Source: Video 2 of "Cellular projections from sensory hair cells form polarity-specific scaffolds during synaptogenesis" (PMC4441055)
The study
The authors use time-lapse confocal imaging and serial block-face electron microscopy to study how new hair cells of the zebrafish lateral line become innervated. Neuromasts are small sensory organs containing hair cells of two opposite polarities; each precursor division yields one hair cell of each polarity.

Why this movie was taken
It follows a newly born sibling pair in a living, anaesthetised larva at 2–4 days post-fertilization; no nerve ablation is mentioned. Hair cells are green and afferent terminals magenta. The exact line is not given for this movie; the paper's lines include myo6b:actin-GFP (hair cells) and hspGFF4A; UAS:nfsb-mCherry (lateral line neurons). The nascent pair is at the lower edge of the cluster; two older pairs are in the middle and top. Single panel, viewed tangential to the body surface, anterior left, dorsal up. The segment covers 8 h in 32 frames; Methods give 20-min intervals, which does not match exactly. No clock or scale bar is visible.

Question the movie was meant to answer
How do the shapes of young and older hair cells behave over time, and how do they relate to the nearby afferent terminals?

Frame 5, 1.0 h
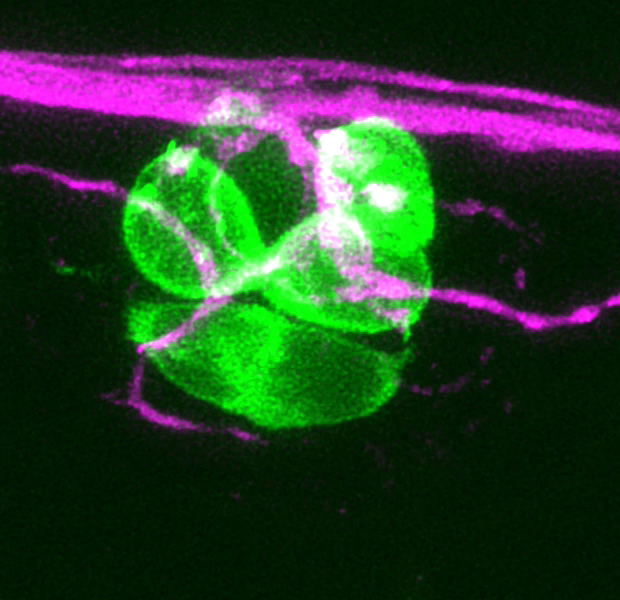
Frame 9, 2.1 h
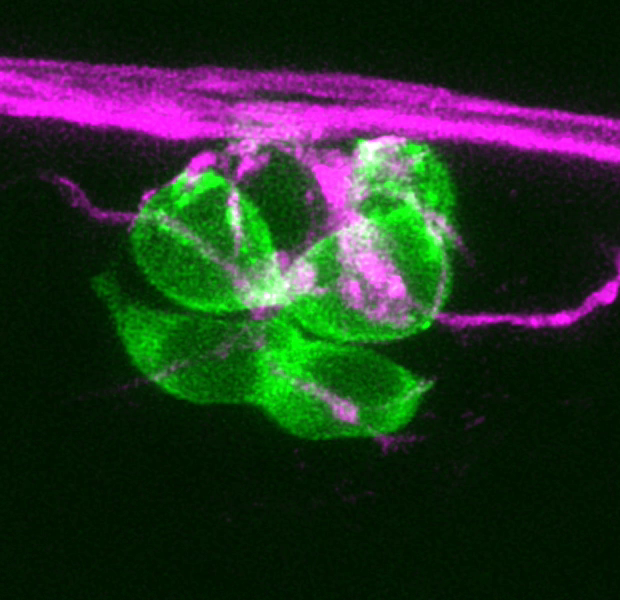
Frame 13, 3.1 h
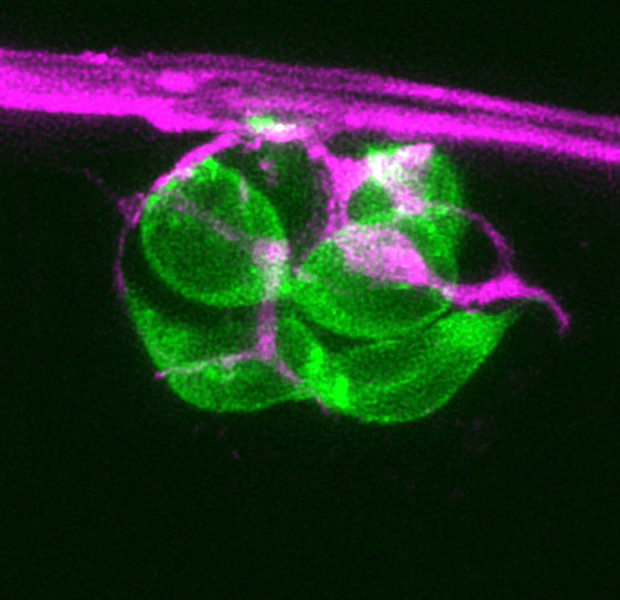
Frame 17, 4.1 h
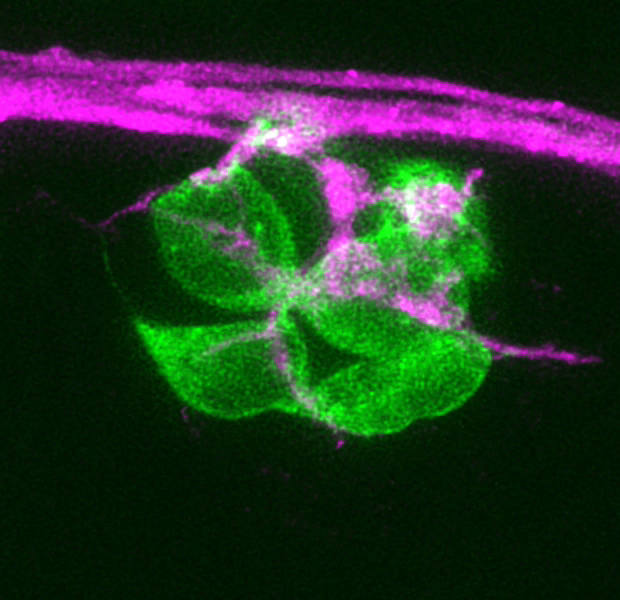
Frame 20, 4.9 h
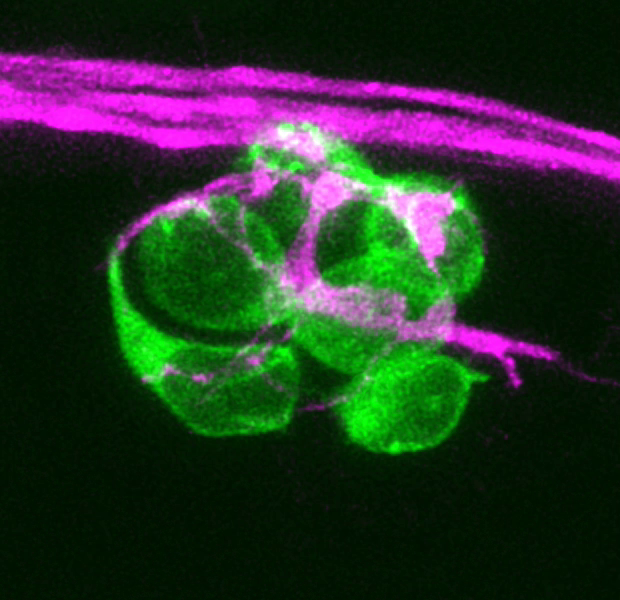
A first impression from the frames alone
Afferent label comes to line an already extended hair-cell projection and briefly outlasts it. Seen: at 2.3 h the projection is long with little afferent label on it. At 2.6 h a faint strand follows it, at 2.8 h afferent label lines its full length, and at 3.1 h the projection has shrunk while a thin neurite still marks the arc. This order suggests the postmitotic hair cell lays a path that a neurite then follows, the reverse of the usual picture of a neurite growing to a waiting target. Inference: adhesive guidance or a scaffold. The neurite could have grown from either end. The 5.4 h repeat is compatible, but the missing time point there hides the order.

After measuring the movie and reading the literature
Nerve branch follows a hair cell's temporary arm
In one young hair cell of a fish's lateral line, nerve label came to line a temporary arm in two of three reaches, and once a bare nerve strand outlived the arm for 15 to 30 minutes; that nerves grow along such arms is already the source paper's main conclusion.

New hair cells in a fish's lateral line must be found by sensory nerve endings. The first reader saw a young hair cell reach an arm round an older neighbour, nerve label then lining it, and a strand left when it withdrew.

No file here can test cause: nobody cut the arm, single nerve fibres are not marked, and 15-min maximum projections cannot prove contact. The case is one cell, with three reaches to the dorsal nerve branch, of which two became lined.

In the first reach the pixels support the reader. At 2.1 h the arm is short. At 2.3 h it spans the arc, and its ventral half has no nerve label beyond green bleed-through, although a short neurite already sits on its dorsal tip. At 2.6 h label comes in from both ends. At 2.8 h it is continuous. At 3.1 h the arm has left the dorsal part; at 3.4 h the arm is gone and the strand still bridges the gap; at 3.6 h the strand is gone. It outlasted the arm by one to two frames, 15-30 min. These frames are not duplicated.

The later reaches speak partly against "arm lays the path". Near 4.1 h a thin arm spans much of the arc and is not followed. From 3.9 to 4.6 h a neurite holds the dorsal arc with no arm beneath it, and at 4.4-4.6 h another neurite lies on the arm's base; arm and dorsal neurite meet near 4.9 h and the arc is then lined. So entry is from both ends in two of two lined reaches, and the nerve leads dorsally in one. Mutual meeting is a serious rival; I put scaffolding of the ventral arc in the first reach at about 60%.

In Video 3 the full sequence is absent. One of two nascent cells shows label along its arm long after contact; in the other the neurite turns away. In Video 6, without nerves, arms still form.

The source paper already states this order as its main conclusion: terminals grow along projections, which then recede. Fig 3C shows such an event in another neuromast, and Fig 5 draws the sequence, including terminals left after retraction. Fig 2A appears to be this neuromast in green only. Fig 1A shows that early contacts are brief, and short-lived contacts by thin neurites were known. Later papers cite the idea. What remains is a single-cell detail: one strand that outlived its arm and then failed.

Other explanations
1. Mutual meeting, or both partners independently following the groove round the older cell (about 30%). For: neurite on the dorsal arc without projection at frames 16-19; entry from both ends at frame 11; strand still there at frame 14. Against: at frame 10 the ventral arc has projection and no neurite above control; the strand is gone one frame after the bare-strand stage.
2. Chance roaming by motile filopodia (about 5-10%). For: neurites cross this region often (frames 5, 7, 9-11), thin motile neurites are known (PMC2637426), and 1 of 3 reaches was not followed. Against: label follows the whole curved arm at frames 12 and 22.
3. A neurite already there but too dim (under 5%). Depth alone would not hide it in a maximum projection; ventral arc at control level in frame 10. A process below detection is not excluded.
4. Artefact: bleed-through, drift, saturation, splicing (under 2%). Red reaches 140 at frame 12 and exists without green at frame 14. The projection images do leave true contact unproven.

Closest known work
Nearest: PMC4441055 (source, opened). Same claim and same kind of event (Fig 3C, Fig 5). Left as new: only the single failed trial (a strand outlasting the projection, then lost) and the mixed order in the later reach.
PMC5997450 (opened at passages): hair cells at 5-15 h extend dynamic basal projections to mediate innervation, citing the source; EM connectome, no order of partners.
PMC5935481 (opened at passages): cites the same interactions; no projection imaging in those passages.
PMC11318972 (opened at passages): cites the source for contact timing; nothing on projections in those passages.
PMC2637426 (opened at passages): thin motile afferent neurites make short-lived contacts, bulged ones stable contacts; no hair-cell projection in those passages.
PMC3049770 (abstract opening only): filopodia and axon-dendrite contacts in other cells.

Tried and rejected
Uncorrected red threshold (background + 5 SD): rejected, since green crosstalk alone crosses it; replaced by corrected red with control traces. Frames 20-22 as an order test: rejected, 20 and 21 are near-duplicates. A neurite on the arc before the projection: looked for in frames 1-9, not seen apart from the dorsal spur in frame 9. Growth direction: not settled, label at both ends in frame 11. Control traces were run for frames 10-14 only, so the later reaches rest on raw profiles and on sight. Literature searches returned no closer match among openings read, which does not show novelty.

